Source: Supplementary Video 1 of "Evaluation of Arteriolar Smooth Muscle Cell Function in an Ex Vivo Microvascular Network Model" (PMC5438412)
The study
The authors excise mesentery from adult male Wistar rats, keep the intact microvascular networks alive in culture for up to three days with or without serum, and test how the vessels, in particular the arteriolar smooth muscle, respond to vasoactive agents.

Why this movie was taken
It is a time-lapse of a Day 0 tissue (freshly excised, not cultured) exposed topically to 20 nM endothelin-1 (ET-1), a peptide that acts on ET-A and ET-B receptors, at 37 °C. There is one grayscale panel. The signal is FITC-conjugated BSI-lectin, which labels endothelial cells of blood and lymphatic vessels; smooth muscle is not labelled directly. There is no perfusion or blood flow in the excised tissue. A = arteriole, V = venule; other vessels are not named. The label changes from "Before" to "20nM ET-1 5 min"; the arrows in the last frame were added by the authors. The movie covers about 5 min, sped up from 2 to 30 frames per second. 10X objective; no scale bar.

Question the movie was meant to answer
Do the arteriole and venule change during exposure to ET-1, and if so, where and when?

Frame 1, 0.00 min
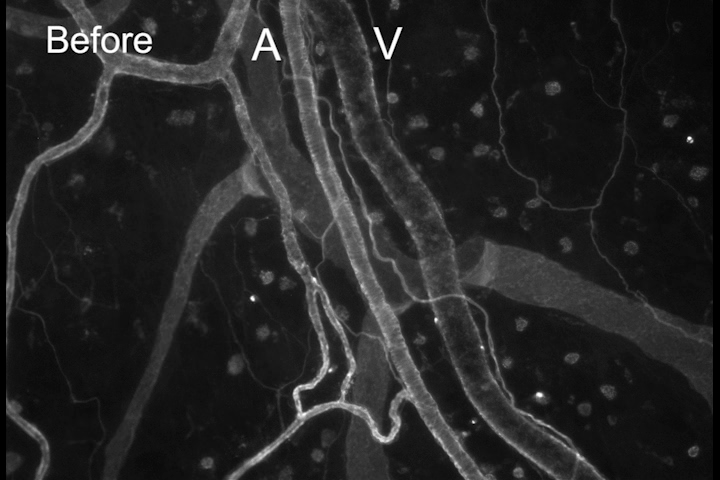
This is a living microvascular network in rat mesentery, traced by lectin on its endothelium. The arteriole (A) is a narrow, straight tube beside the wider venule (V), and finer branches and capillary-sized vessels connect or spread around them. The broad, dimmer vessels passing beneath the pair are probably lymphatics; the flared, brighter cuffs where they join are probably valve regions. The rounded cells scattered through the tissue are probably interstitial cells such as mast cells or macrophages.

In the animal, circumferential smooth muscle sets arteriolar diameter and so resistance to flow, while the venule, with its sparser muscle, drains and stores blood. ET-1 is known to act on muscle ET-A receptors (and some ET-B), raising calcium through Gq and driving myosin-powered contraction; endothelial ET-B can oppose this through nitric oxide. Here there is no flow or luminal pressure, so any narrowing would report active wall contraction against the passive wall and surrounding tissue.

Before ET-1, both vessels are open, with smooth, continuous outlines and no local constriction. Fine cross-banding along the arteriole probably reflects its muscle wrapping, seen only indirectly. One frame cannot reveal how much resting tone is present, but it provides the baseline widths.

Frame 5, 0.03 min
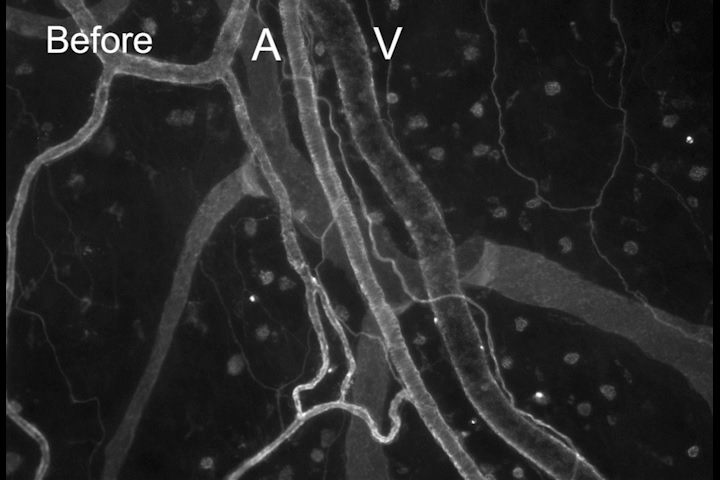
The network holds steady before ET-1. Over these two seconds or so, the arteriole and venule keep the same widths and smooth outlines, and neither the finer branches nor the capillary-sized vessels change calibre. The arteriolar muscle therefore shows no visible twitch or local spasm, although an unchanging diameter fits either relaxed muscle or steady tone balanced by the passive wall and surrounding tissue.

The probable lymphatics also keep their shape, with no contraction wave passing along them. That says little about whether they can pump, because lymphatic contractions in other preparations are commonly seconds or more apart, and slow arteriolar vasomotion could be missed in the same way. The interval does show that the baseline is stable enough from moment to moment for a later sustained narrowing to stand out.

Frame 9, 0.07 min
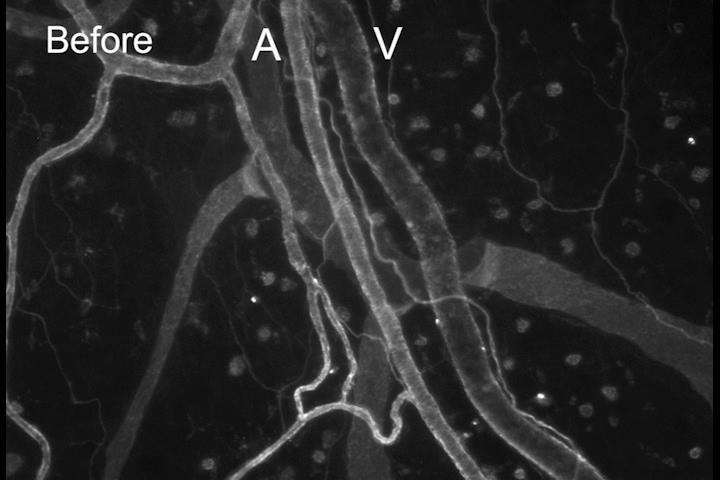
The network remains at its pre-endothelin baseline: the arteriole and venule keep their widths along their whole visible lengths, and the side branches, capillary-sized vessels and probable lymphatics stay open and unchanged. The arteriolar endothelium keeps its fine cross-banding and smooth outline, with no beading or pinching that would suggest a group of muscle cells tightening locally.

The tissue on the venular side drifts very slightly, carrying the vessels and the scattered interstitial cells together, with a small softening of focus. Because neighbouring structures move as one and the vessel walls do not approach each other, this is probably passive movement of the thin mesentery rather than muscle contraction. Roughly four seconds of steady calibre now make fast spontaneous constrictions unlikely here, but this is still too short to exclude slow vasomotion or to tell how much resting tone the muscle holds.

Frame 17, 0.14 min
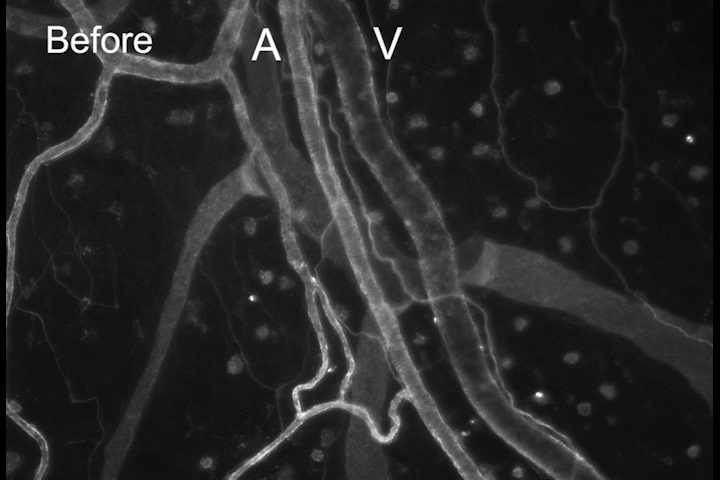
The network is still at rest before ET-1. The arteriole and venule keep their calibre along their visible lengths, and the arteriolar branches, including the looped one leaving its lower part, stay open without pinching. Any tone the arteriolar muscle holds is therefore steady over about eight seconds of baseline, with no sign of a constriction starting at a branch point or spreading along the wall. The endothelial cross-banding looks a little softer in places, but the outer walls do not move together, so this is probably a slight focus change rather than muscle shortening.

The small drift of the last interval reverses early in this one: interstitial cells and vessels on both sides of the pair swing back together to about where they began, then lie still. A reversible shift shared by the whole tissue again suggests passive movement of the mesentery. The probable lymphatics also show no contraction. Slow vasomotion or lymphatic pumping with longer pauses remains possible.

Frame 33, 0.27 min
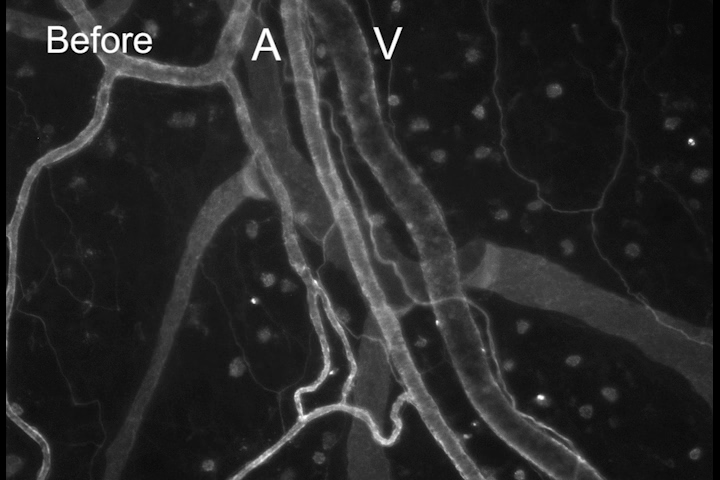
The network still holds its pre-endothelin calibre, now over about 16 seconds. The arteriole and venule keep their widths, the looped arteriolar branches stay open, and neither capillary-sized vessels nor probable lymphatics narrow. Any arteriolar muscle tone is therefore still steady, with no convincing vasomotion, although cycles longer than this baseline remain possible.

The one event is mechanical: at the very end, after seconds of near stillness, the tissue makes a small, abrupt jump. Interstitial cells on both sides of the vessel pair move the same way by about the same amount, and the vessels move with them. Contracting muscle would instead draw opposite walls together and tug on nearby tissue, so this is probably passive displacement of the mesentery, perhaps from disturbed bath fluid or a break in recording. The arteriole's cross-banding softens at the same step, probably from a slight focus change, so it is not evidence of muscle shortening.

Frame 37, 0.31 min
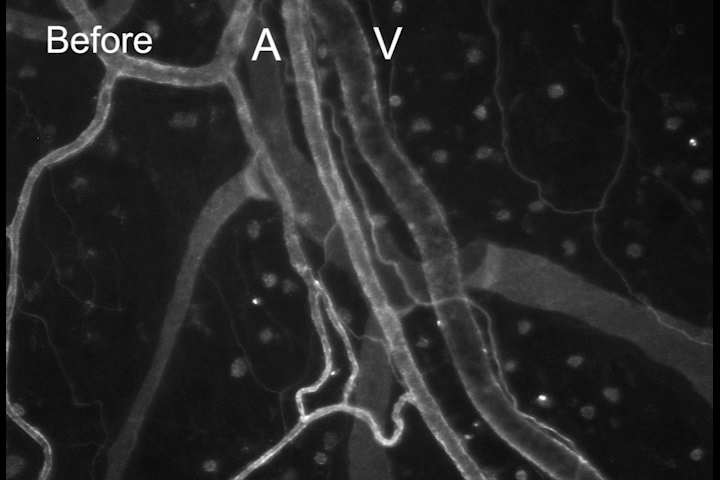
The network stays at its pre-endothelin baseline, now for nearly 19 seconds. The arteriole, venule, looped arteriolar branches and probable lymphatics all hold their calibre, and no segment pinches or dilates. The arteriolar muscle therefore shows no spontaneous constriction, although slow vasomotion and the amount of resting tone remain undetermined.

The tissue lies almost still for most of the interval, then makes another small, abrupt shift at the very end, carrying interstitial cells and vessels in the lower and venular regions together. The arteriole's fine cross-banding is clear until that step, then softens while its two walls keep their spacing. Movement and blur arriving together, without narrowing, again point to passive displacement of the thin mesentery with a slight focus change, probably from disturbed bath fluid or a break in recording. Small shifts in vessel position or in banding sharpness should therefore not count as a response to ET-1; a change in wall-to-wall width would.

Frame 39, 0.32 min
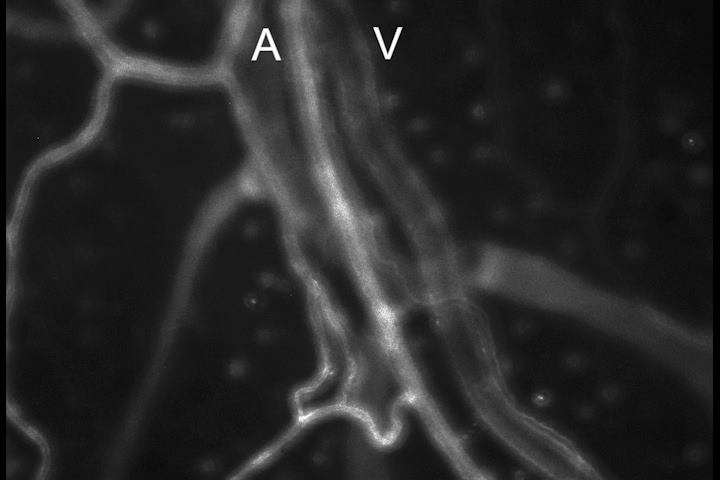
The mesentery has probably just been disturbed by the addition of ET-1 to the bath, and no vascular response can be read yet. The "Before" label has gone, and within about a second the whole network loses focus: the fine capillaries fade, interstitial cells become diffuse discs, and the arteriole's cross-banding merges into a bright core. Unstained as well as muscle-bearing territory is affected at once, too widely and quickly for muscle contraction to explain.

The arteriole, venule and looped branches keep nearly the same courses and junctions, so the thin tissue has probably shifted mainly in depth. The lower loop stays sharper than the upper venule, which suggests uneven lifting or tilting. The venule's faint, seemingly drawn-in upper outline and the arteriole's bright core are therefore not evidence of constriction, because blur hides the walls. ET-1 must still reach the muscle and raise its calcium, so the first reliable test will be wall-to-wall width once focus returns.

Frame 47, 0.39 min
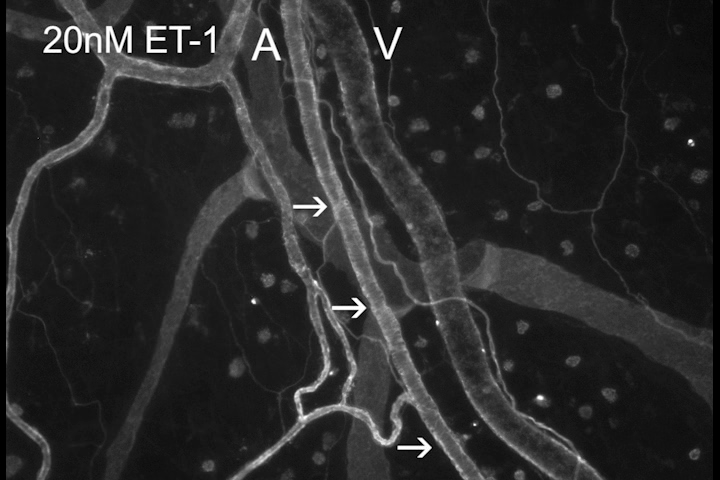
The arteriole is now labelled as exposed to 20 nM ET-1 but has not visibly constricted. With focus restored, its walls stay well apart at all three sites the authors marked with arrows, and its fine cross-banding is distinct again. The arrows tell us where to watch and are not themselves evidence of contraction. The venule is also open along its length, so its drawn-in upper outline in the last note was indeed blur. Capillaries, looped branches and probable lymphatics reappear on their earlier courses, which supports a passive disturbance in depth.

The return to focus is abrupt, so a pause in recording is likely and the exact time since ET-1 arrived is uncertain. In other arteries, ET-1 constriction usually develops over tens of seconds to minutes, as the peptide diffuses in and muscle calcium rises. Signalling may already have begun in this muscle, but the lectin cannot show it. These open walls become the starting widths for judging the response.

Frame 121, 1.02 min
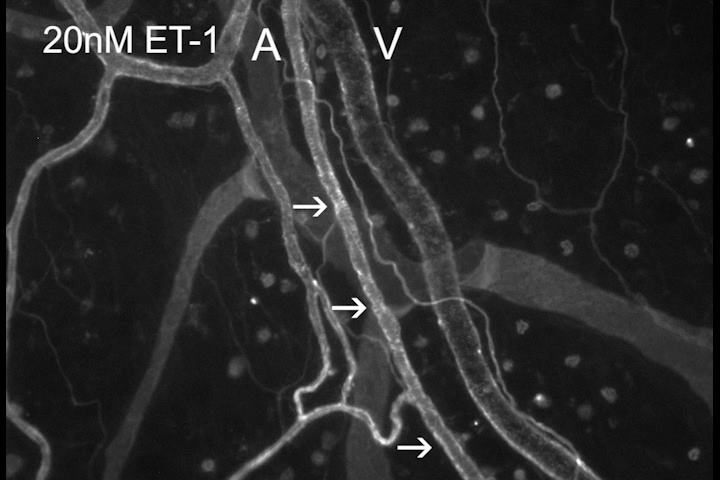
The arteriole is now constricting, the first clear response to ET-1. Its walls draw together gradually along nearly the whole visible length, slightly at first and plainly from about 0.7 min. From above the upper arrow to beyond the middle one, most segments have now lost roughly a fifth to a third of their width. Two stretches lag: one just beyond the middle arrow, left as a wider bulge, and the segment at the lowest arrow. Muscle cells are probably responding unequally, perhaps because of differences in receptor number, muscle coverage or peptide access. Brighter lectin signal along the narrowed segments probably reflects endothelium crowding and folding as the muscle shortens around it.

The venule follows. Its walls begin to converge at about 0.7 to 0.9 min, first between the levels of the middle and lowest arrows and then toward the upper arrow, so it is already about a tenth narrower on average. Its sparser muscle can therefore contract too, only later and less deeply. Interstitial cells stay in place and the probable lymphatics keep their calibre, so this is active narrowing rather than drift or general shrinkage. The gradual onset fits receptor signalling through calcium and myosin, though none of these is imaged. With no flow or pressure, the constriction does not depend on a myogenic trigger.

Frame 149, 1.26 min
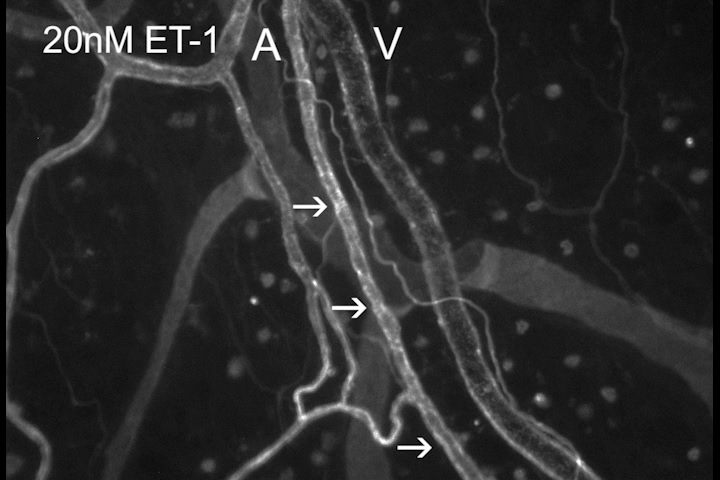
Both vessels keep tightening, and the venule now does so plainly. Over about 14 seconds the venule's walls move closer most clearly at the level of the upper arrow, where it goes from about a tenth to nearly a fifth narrower than before ET-1; its lowest stretch, which started first, changes little. Venular muscle is therefore responding in sequence along the vessel, probably because the peptide reaches it, or the muscle answers it, at different times.

The arteriole also narrows further, mainly above the upper arrow, where it is now about 30% slimmer, while the bulge just beyond the middle arrow and the segment at the lowest arrow barely change. Lectin signal around the upper arrow becomes denser and patchier as the pale lumen between the walls shrinks, consistent with endothelium folding inside a shortening muscle layer.

No segment reopens, so any ET-B/nitric oxide relaxation is not outweighing contraction. Slow, maintained narrowing fits continued calcium entry, perhaps with Rho-kinase holding myosin phosphorylated, though neither is imaged. Interstitial cells hold their place and the probable lymphatics their width, arguing against general tissue shrinkage. Any change in the unnamed vessel on the arteriole's other side is too small to call.

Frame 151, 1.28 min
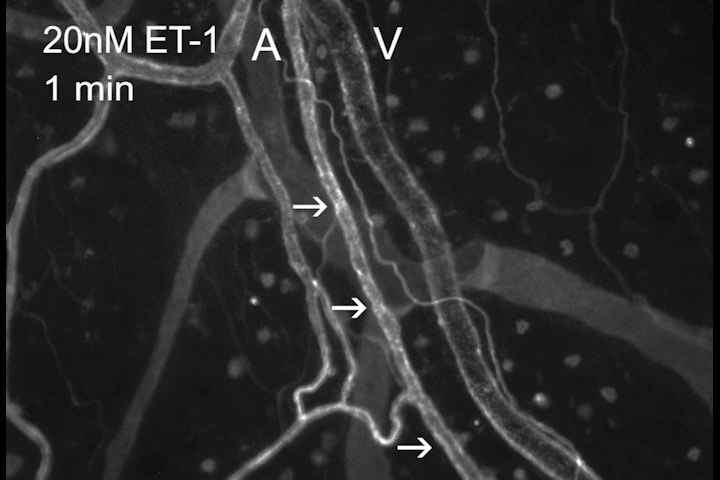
The arteriole and venule hold their constriction without visible further tightening over this interval of about a second. The arteriole stays slim above and around the upper arrow and on toward the middle one, and wider just beyond the middle arrow; the venule keeps the reduced width it has reached. The unnamed vessels on the arteriole's other side and the probable lymphatics also keep their calibre. A steady width over so short a time fits slow, maintained muscle contraction, but it cannot tell a plateau from continued gradual narrowing. The network sharpens abruptly here, from a focus change, so crisper walls are not a new response.

What is new is the authors' 1 min mark, which ties the response to exposure time. If it counts from when the ET-1 label and sharp focus appeared, the arteriole was narrowing plainly within roughly half a minute, with the venule following some 10 to 20 seconds later. That delay suits peptide diffusion followed by receptor signalling and myosin activation, though none of these steps is imaged. The mark does not tell how long any recording pause before the label lasted, so the true delay from addition could be longer.

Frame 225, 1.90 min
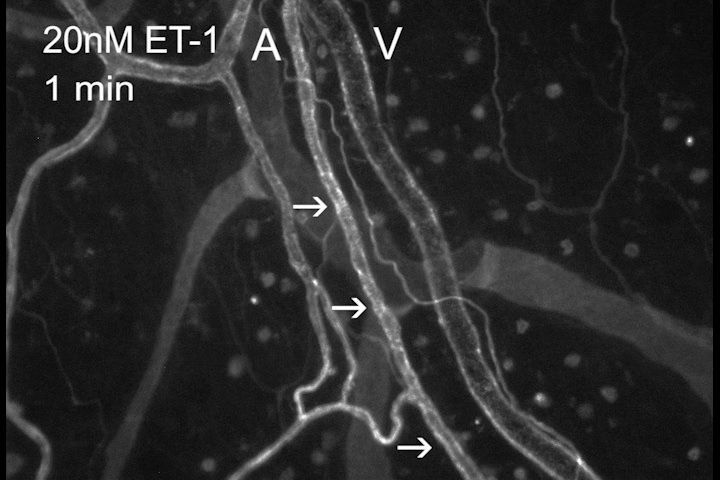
The arteriole maintains its constriction and tightens further over these 37 seconds, now mainly where it had lagged. The segment at the lowest arrow, almost unchanged until now, loses about 15% of its width, and the bulge just beyond the middle arrow slims more slowly. This supports the earlier idea that muscle there responds later rather than not at all. The upper arrow segment, already tight, changes little and is probably nearing the limit set by its shortened muscle and the folded endothelium within.

The venule also goes on narrowing, chiefly at and above the level of the upper arrow, where it is now about a quarter slimmer than before ET-1; its lowest stretch has nearly stopped at about a tenth. It remains open, but its contraction is no longer in doubt, because both walls have moved toward each other while the probable lymphatics have kept their width.

No segment of either vessel reopens or oscillates. In isolated rat mesenteric resistance arteries, ET-1 contraction runs through muscle ET-A receptors and is quasi-irreversible (PMC2879375), which fits the sustained arteriolar response. The late recruitment could reflect slower peptide access, fewer receptors or spread of activation between muscle cells, and the lectin cannot separate these.

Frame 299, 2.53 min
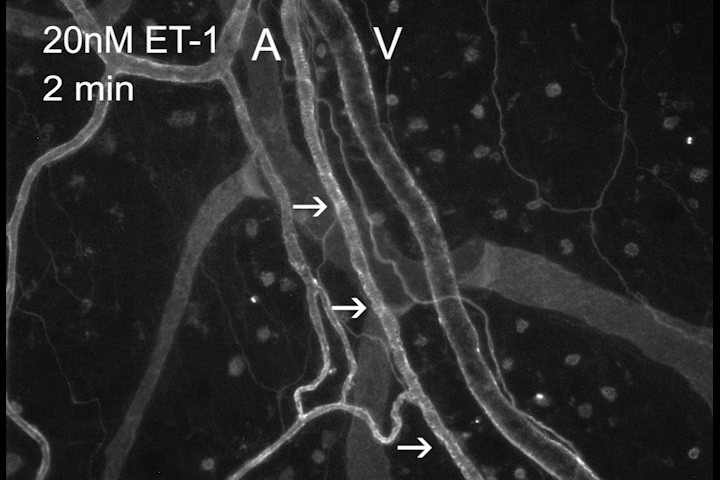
The arteriole sustains its constriction, and the late segment at the lowest arrow completes most of its narrowing: its walls draw in to about a quarter below their starting width, with denser, banded lectin signal filling the space between them. A focus shift at about 2.3 min sharpened the banding, but the walls were already converging before it, so this is real tightening. The bulge just beyond the middle arrow also slims a little more. From the upper arrow to the middle one the vessel hardly changes, which suggests that muscle there has neared a balance between myosin-driven force and the resistance of its compressed, folded wall.

The venule stays narrowed and is approaching its own steady width, about a quarter below baseline on average. Its speckled surface gives way to crisp edges around a darker lumen because the focal plane has moved, not because it dilated. The probable lymphatics keep their calibre, so the response belongs to the muscled blood vessels rather than the whole tissue.

The authors' 2 min mark appears about 0.9 min after their 1 min mark on the movie's timing. Their clock therefore runs slightly faster than the frame times and traces back to the moment the ET-1 label appeared with focus restored.

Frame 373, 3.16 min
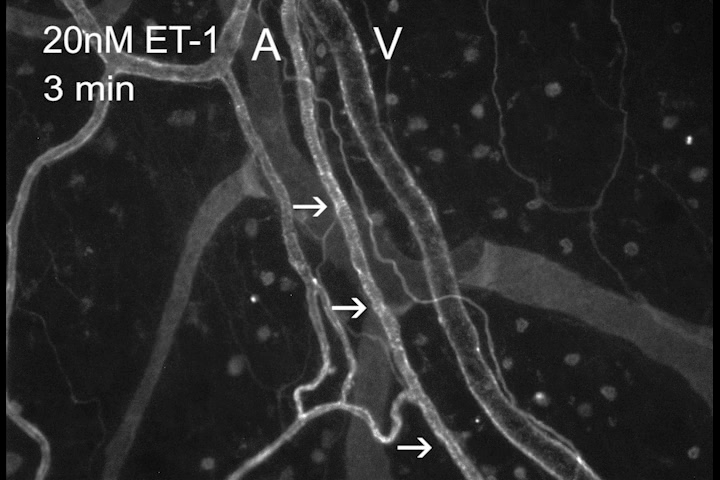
The arteriole holds its constriction past the authors' 3 min mark, with little further narrowing. It stays slim from above the upper arrow to the middle one, while the two late stretches, just beyond the middle arrow and at the lowest arrow, still tighten by a few per cent. Most of the shortening therefore came in the first two minutes, and most of the muscle is now probably near a plateau, where its force is balanced by the compressed wall. With no dilation or rhythmic cycling, neither desensitisation nor endothelial nitric oxide is visibly overcoming the contraction.

The venule also holds its contraction. It remains open but about a quarter narrower than before ET-1, with no clear change over this interval; the return of speckling on its wall is probably a small focus change. Its slimmer, slightly uneven outline shows that some stretches shortened more than others. The unnamed vessel beside the arteriole and the probable lymphatics show no clear change in this interval.

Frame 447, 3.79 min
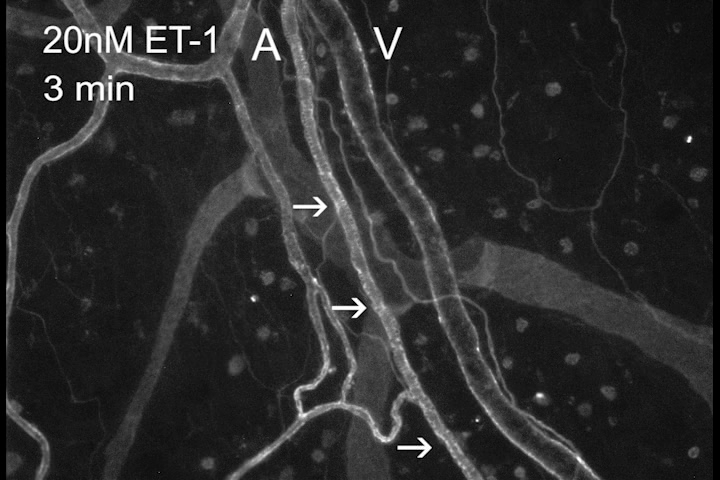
The arteriole holds its constriction for another 38 seconds or so with almost no further narrowing, which strengthens the case for a plateau. It stays slim from above the upper arrow to the middle one, with only a trace of continued slimming in the two stretches that responded late. The patchy lectin signal along its wall keeps much the same pattern, so the folded endothelium is neither visibly compressed further nor opening out. A brief calcium release alone would probably have begun to relax by now. The sustained width better fits continued calcium entry or Rho-kinase keeping myosin phosphorylated, though neither is imaged. No rhythmic cycling appears at this time scale.

The venule is at a plateau as well, open but still about a quarter narrower than before ET-1. Its wall speckling softens and its edges sharpen with focus while its width stays put, so the two can be told apart. The unnamed vessel, capillaries and probable lymphatics show no clear calibre change in this interval.

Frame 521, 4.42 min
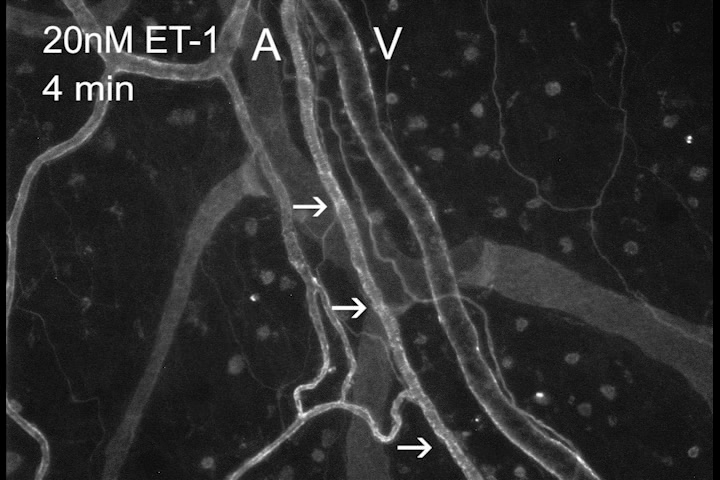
The arteriole stays constricted past the authors' 4 min mark with no visible further tightening. It remains slim along its length, and the patchy lectin pattern along its wall persists, so the muscle neither relaxes nor cycles. Width has now changed little for roughly two minutes, making a plateau the best reading. The muscle is probably holding force against the compressed wall while ET-1 signalling continues, although a purely passive failure to re-expand is also possible without luminal pressure, so a steady width alone does not prove steady force.

The venule keeps its reduced width too, with neither further contraction nor recovery. The unnamed vessel beside the arteriole and its upstream junction hold steady in this interval; compared with the baseline they are slimmer by only about a tenth or less, close to what a focus change could produce, despite sharing the same bath. Sparser or less responsive muscle there would explain this, but the lectin cannot show it. The probable lymphatic beneath shows no contraction wave.

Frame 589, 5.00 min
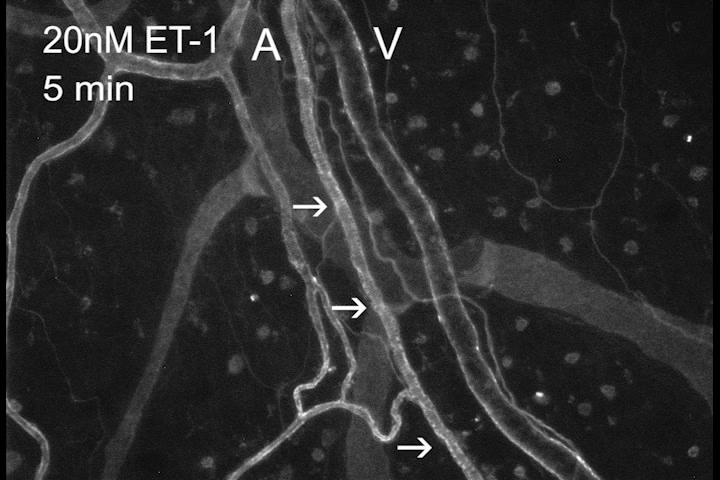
The arteriole stays constricted past the authors' 5 min mark, with no visible tightening, relaxation or cycling in this last interval. It ends about a third narrower than before ET-1, and the patchy lectin pattern along its endothelium is unchanged. Most of the narrowing therefore happened in the first two minutes of exposure, followed by a plateau of two minutes or more. Sustained ET-A signalling probably holds the muscle shortened, but without luminal pressure or a washout the movie cannot separate steady force from failure to re-expand.

The venule also ends contracted: open, but about a quarter narrower on average, nearly 30% at the level of the upper arrow and only about a tenth at its top and lower ends. The unnamed vessel shows at most a small change, and the probable lymphatics keep their calibre.

Taken together, the freshly excised arteriole responds within the first minute, unevenly along its length, and the venule follows with a later and proportionally smaller contraction. Muscle in both thus remains able to contract without flow, although one tissue cannot show which receptor is responsible.

